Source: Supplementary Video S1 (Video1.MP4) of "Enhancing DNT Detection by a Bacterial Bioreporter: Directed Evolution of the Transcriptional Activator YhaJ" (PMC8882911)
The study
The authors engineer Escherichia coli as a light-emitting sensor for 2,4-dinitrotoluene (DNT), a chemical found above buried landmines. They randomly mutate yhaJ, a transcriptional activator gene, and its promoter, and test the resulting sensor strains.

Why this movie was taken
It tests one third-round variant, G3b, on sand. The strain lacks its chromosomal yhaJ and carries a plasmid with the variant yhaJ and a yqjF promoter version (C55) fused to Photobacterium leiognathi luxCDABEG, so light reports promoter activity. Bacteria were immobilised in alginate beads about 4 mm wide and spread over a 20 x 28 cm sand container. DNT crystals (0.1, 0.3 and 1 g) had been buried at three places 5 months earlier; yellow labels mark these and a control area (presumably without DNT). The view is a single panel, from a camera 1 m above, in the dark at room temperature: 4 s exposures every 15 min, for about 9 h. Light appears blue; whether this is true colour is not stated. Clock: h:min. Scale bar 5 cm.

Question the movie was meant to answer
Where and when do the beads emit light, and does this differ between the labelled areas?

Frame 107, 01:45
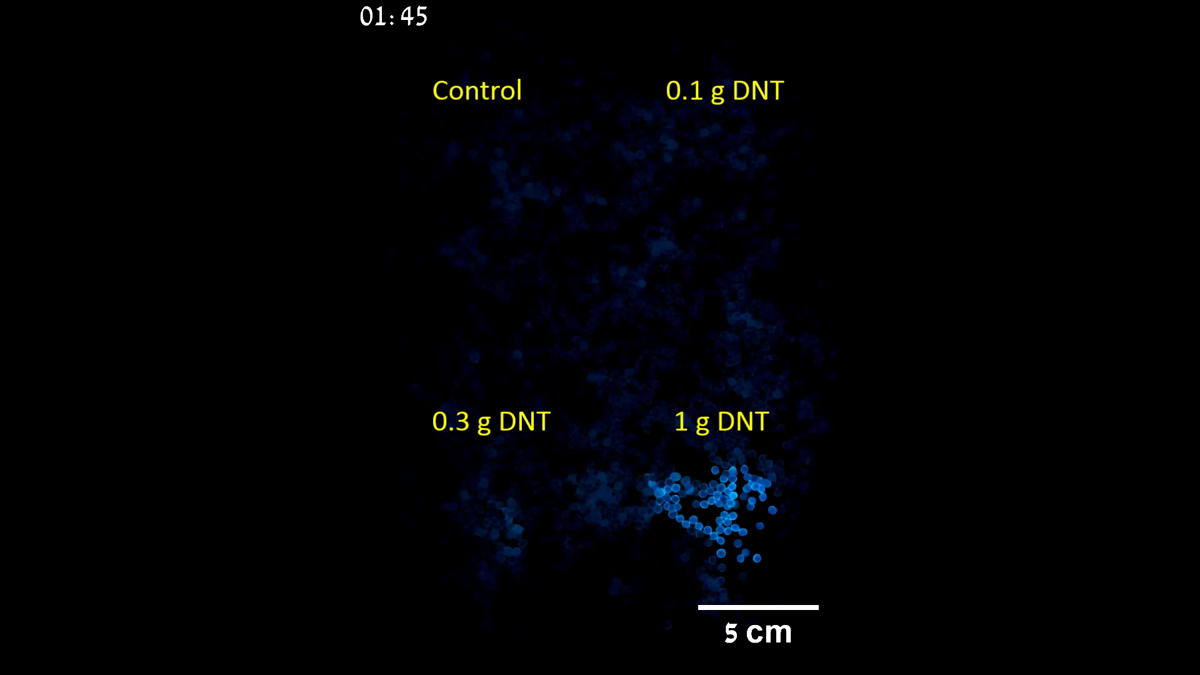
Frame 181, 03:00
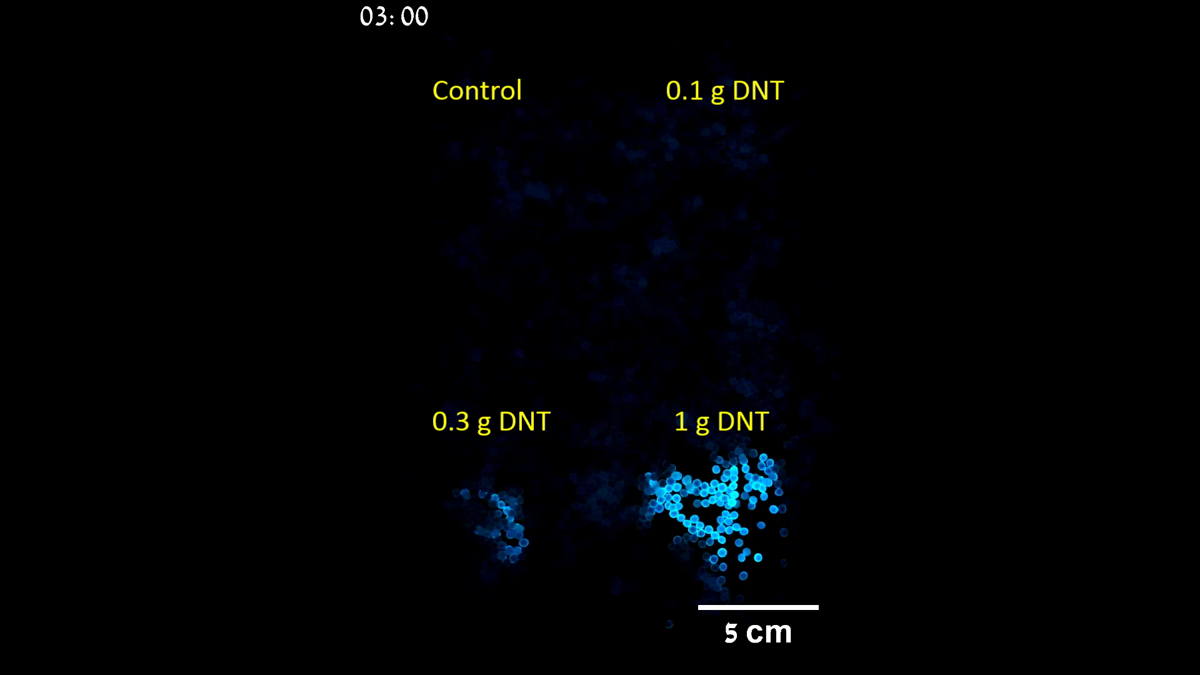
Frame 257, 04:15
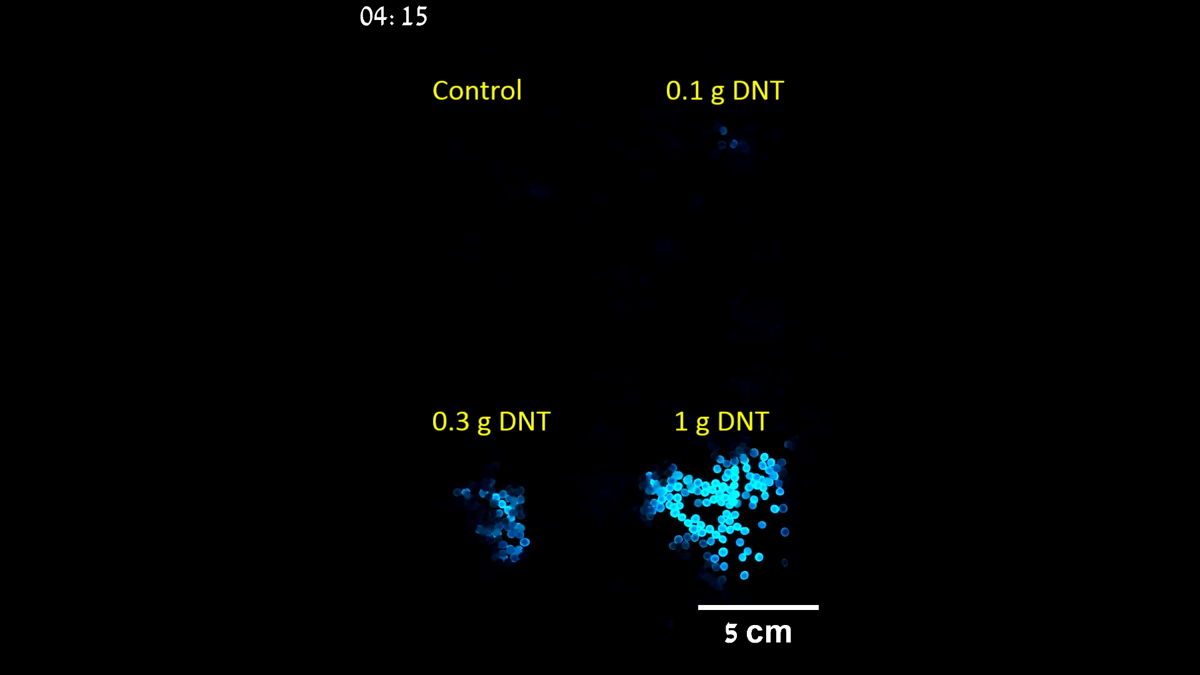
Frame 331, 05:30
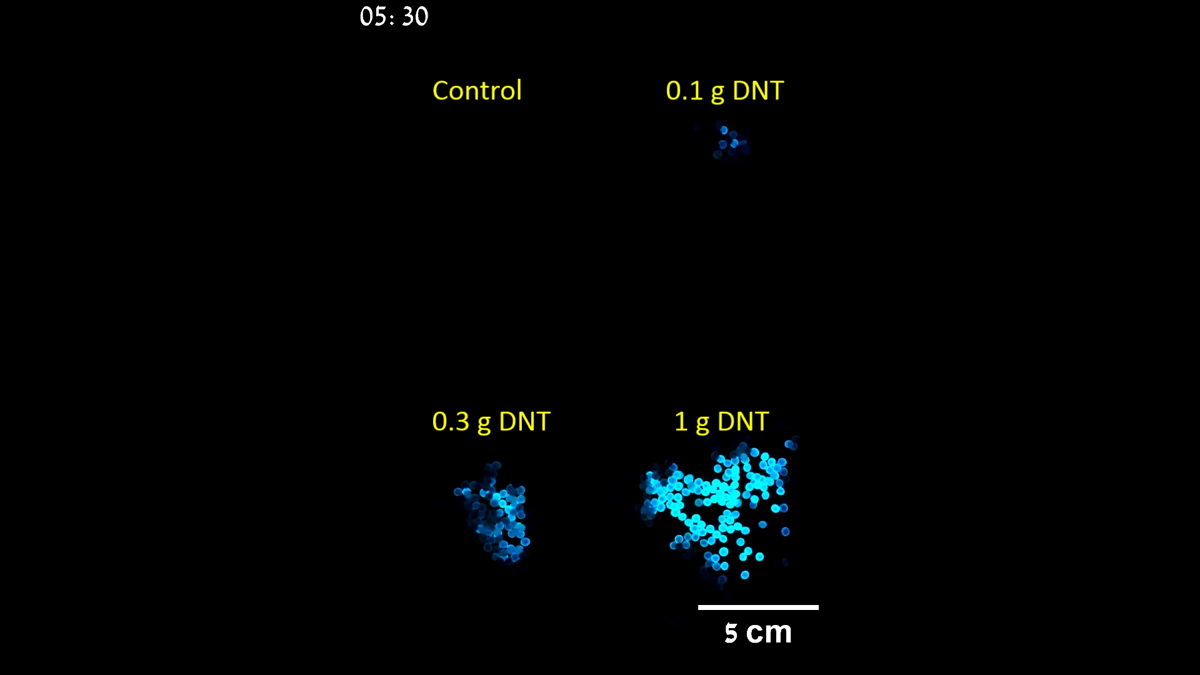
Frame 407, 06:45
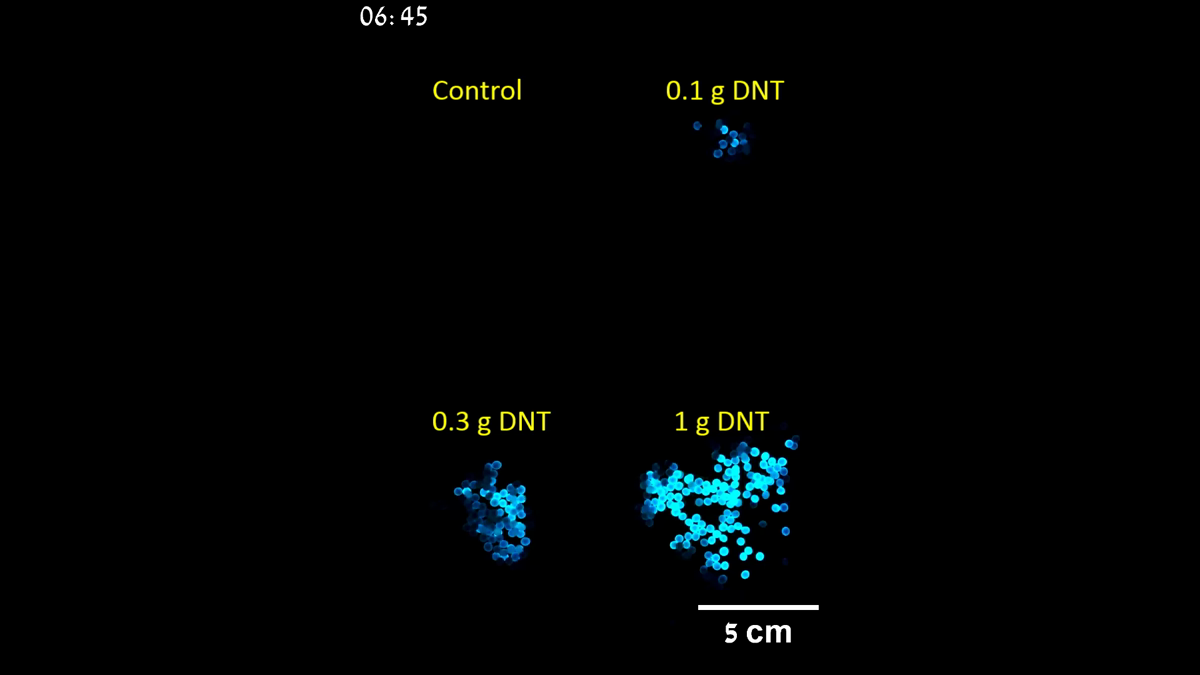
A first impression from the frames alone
Light loss may run on a clock that starts at each site's own induction. Seen: the 1 g beads start at about 00:45, peak near 06:15 and decline from about 07:00. The 0.3 g group starts at about 01:30 to 01:45 and stops gaining near 08:00. The 0.1 g group starts at about 03:00 to 03:30 and still rises at 08:45. The delay from onset to levelling is similar at the first two sites, roughly 5.5 to 6.5 h, despite very different brightness. Within 0.3 g, the half farther from the label lit early and is also the first to dim. Inference: each bead may give a pulse of roughly fixed length, set by time since induction (for example lux burden, a finite carbon reserve or accumulating DNT products), rather than by clock time or brightness alone. This predicts that 0.1 g would level off only after the movie ends. Two sites cannot prove it, and saturation blurs the 1 g peak.

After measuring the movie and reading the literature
Sensor beads dim after lighting, without fixed delay
Over the largest buried DNT source, beads that lit later tended to dim later, but over the middle source beads that lit together split into early dimmers and late ones, so a single built-in timer does not explain the loss of light.

The beads carry bacteria that glow when they sense DNT. The first reader saw the strongest site fade while weaker ones still brightened, and proposed a light pulse of roughly fixed length, timed from each bead's own induction.

The decisive test, matched DNT given at staggered times, cannot be run on this movie, and the tests that can be run do not all favour the idea. Over 0.3 g, 21 beads were due to peak by 8.0 h if they followed the 1 g delay; 10 had and 11 had not. Fourteen beads lit at 1.5-2.3 h, yet 7 peaked at 6.0-6.25 h and 7 at 8.0-8.75 h. All 7 beads over 0.1 g were still at maximum and cannot test it.

The group pattern itself is real. After drift correction I followed 125 beads. Median onsets were 1.2, 2.4 and 5.7 h; 69 of 84 beads at 1 g faded by more than 10%. The authors plot the same group curves in Figure 8C, without discussing the dimming in the text read.

At 1 g there is an association. Of 41 later-lit beads, 28 peaked later than the median, against 11 of 42 earlier-lit. The slope is 0.88 h per hour (95% CI 0.60-1.64), but 0.46 (0.12-1.11) once distance and crowding are included. Time since onset fits better than clock time. Close neighbours agree only weakly: 65 of 101 pairs, local permutation p = 0.08. Local dose could therefore drive both onset and dimming.

Brightness is a poor explanation: the 7 early peakers at 0.3 g were mostly the dimmer beads, with maxima 78-119 against 108-215. Crowding is mixed: outlying 1 g beads kept more light, yet one isolated bead went fully dark, looking smaller as it faded. My earlier statement that all sites paused together near 6.5-7 h is withdrawn; only 7 of 61 beads at 1 g did so.

Causes are untested. In Figure 7, other strains on sand peak near 5 h even without DNT. In liquid, the true yqjF inducer nearly vanishes after about 300 min (PMC5031710). The resemblance to the 1 g median of 4.96 h may be chance.

Verdict: the group observation is already plotted. What is new is a bead-level association at one site in one tray, and split fates at a second that contradict a universal fixed pulse.

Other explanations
1. Position or local DNT dose (onset only a proxy): about 50% as a large contributor. For: distance effect and weakened slope. Against: onset keeps a positive slope after distance and crowding. Dose is not measurable here.

2. Wall clock since deployment: about 10% alone, about 45% as a contributor. For: 7 early-onset 0.3 g beads peak at 6.0-6.25 h, the 1 g median time; the non-DNT background dies over the whole tray by about 4.5 h; in Figure 7 (other strains) all doses and the control peak near 5 h. Against: 1 g slope above zero; 0.1 g still rising. A shared pause at 6.5-7.0 h is NOT established: 17 of 30 beads at 0.3 g and 3 of 4 at 0.1 g show it, but only 7 of 61 at 1 g.

3. Brightness or lux burden: about 10%. Against: of the 14 matched 0.3 g beads, the 7 early peakers had maxima 78-119 and the 7 late ones 108-215. At 1 g its partial effect is small (0.22).

4. Crowding: about 25% as a contributor. For: partial correlation with retained light -0.41; 16 lower outlying beads keep 94% vs 62% for 67 upper ones. Against: the early-dimming 0.3 g half is less crowded (0.60 vs 0.79), and an isolated 1 g bead goes fully dark. Only lit neighbours are counted.

5. Drying: untested, about 15%. The isolated bead that went dark (peak 97, then 0) looks smaller and flatter as it fades; its isolated neighbours stay bright.

6. Transient true inducer: about 30% as an underlying cause, untested. In liquid, yqjF-inducing activity nearly vanishes after about 300 min in wild type but persists in yhaJ and yhaK mutants. The match to 4.96 h may be chance, and this strain lacks chromosomal yhaJ.

7. Display, drift or clipping as sole cause: under 5%. Figure 8C shows the same 1 g rise and fall, and sites move in opposite directions in the same images.

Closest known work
Nearest for the observation: PMC8882911 (source, opened). Same: staggered rise, peak and fall by site. Left as new: only the bead-level comparison (onset link in 1 g; split fates among 14 matched beads at 0.3 g).

Nearest for a mechanism: PMC5031710 (opened). Same: yqjF/YhaJ sensing with an inducer whose activity almost disappears after about 300 min in wild type. Differs: liquid, 75 mg/l DNT, no beads or staggered onset; activity persists in yhaJ and yhaK mutants.

PMC8961053 (opened, passages). Alginate DNT sensor beads; high cell density harmful, possibly oxygen. Differs: density inside beads, no decline timing.

PMC10493890 (opened, passages). Beads with the same promoter and lux on sand over 10 h. The passages read give 4 h images, not per-bead decay.

PMC13702335 (opened, passages). Minefield use; the passages do not address decline.

PMC5456779 (search abstract only). Immobilised toluene sensor with dose-dependent maxima; not opened.

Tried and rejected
- Detection without drift correction: only 73 beads; replaced. Blue channel: too clipped.
- One timer for both sites: rejected. Brightness as driver: not supported.
- Shared slow-down of all three sites at 6.5-7 h, stated in my first draft: withdrawn, since only 7 of 61 beads at 1 g show it.
- Neighbour-pair test at 1 g: 65 of 101 informative pairs agree (19 further pairs tie), rho 0.25, local permutation p = 0.08; not decisive.
- Onset before 1.6 h only: slope 0.62, interval includes zero.
- 0.1 g prediction: 0 of 7 beads were due by 8.0 h, so no test.
- One isolated 1 g bead that faded to zero was left out of the fits; checked, it is real. It peaked at about 4.5 h in raw values, onset below 1.25 h.
- One script failed on syntax.
- Searches found no test of onset-locked dimming across beads; they cover open titles and abstracts only.
- Not possible here: raw counts, staggered exposure at matched dose, imaging past 8:45, a replicate tray.

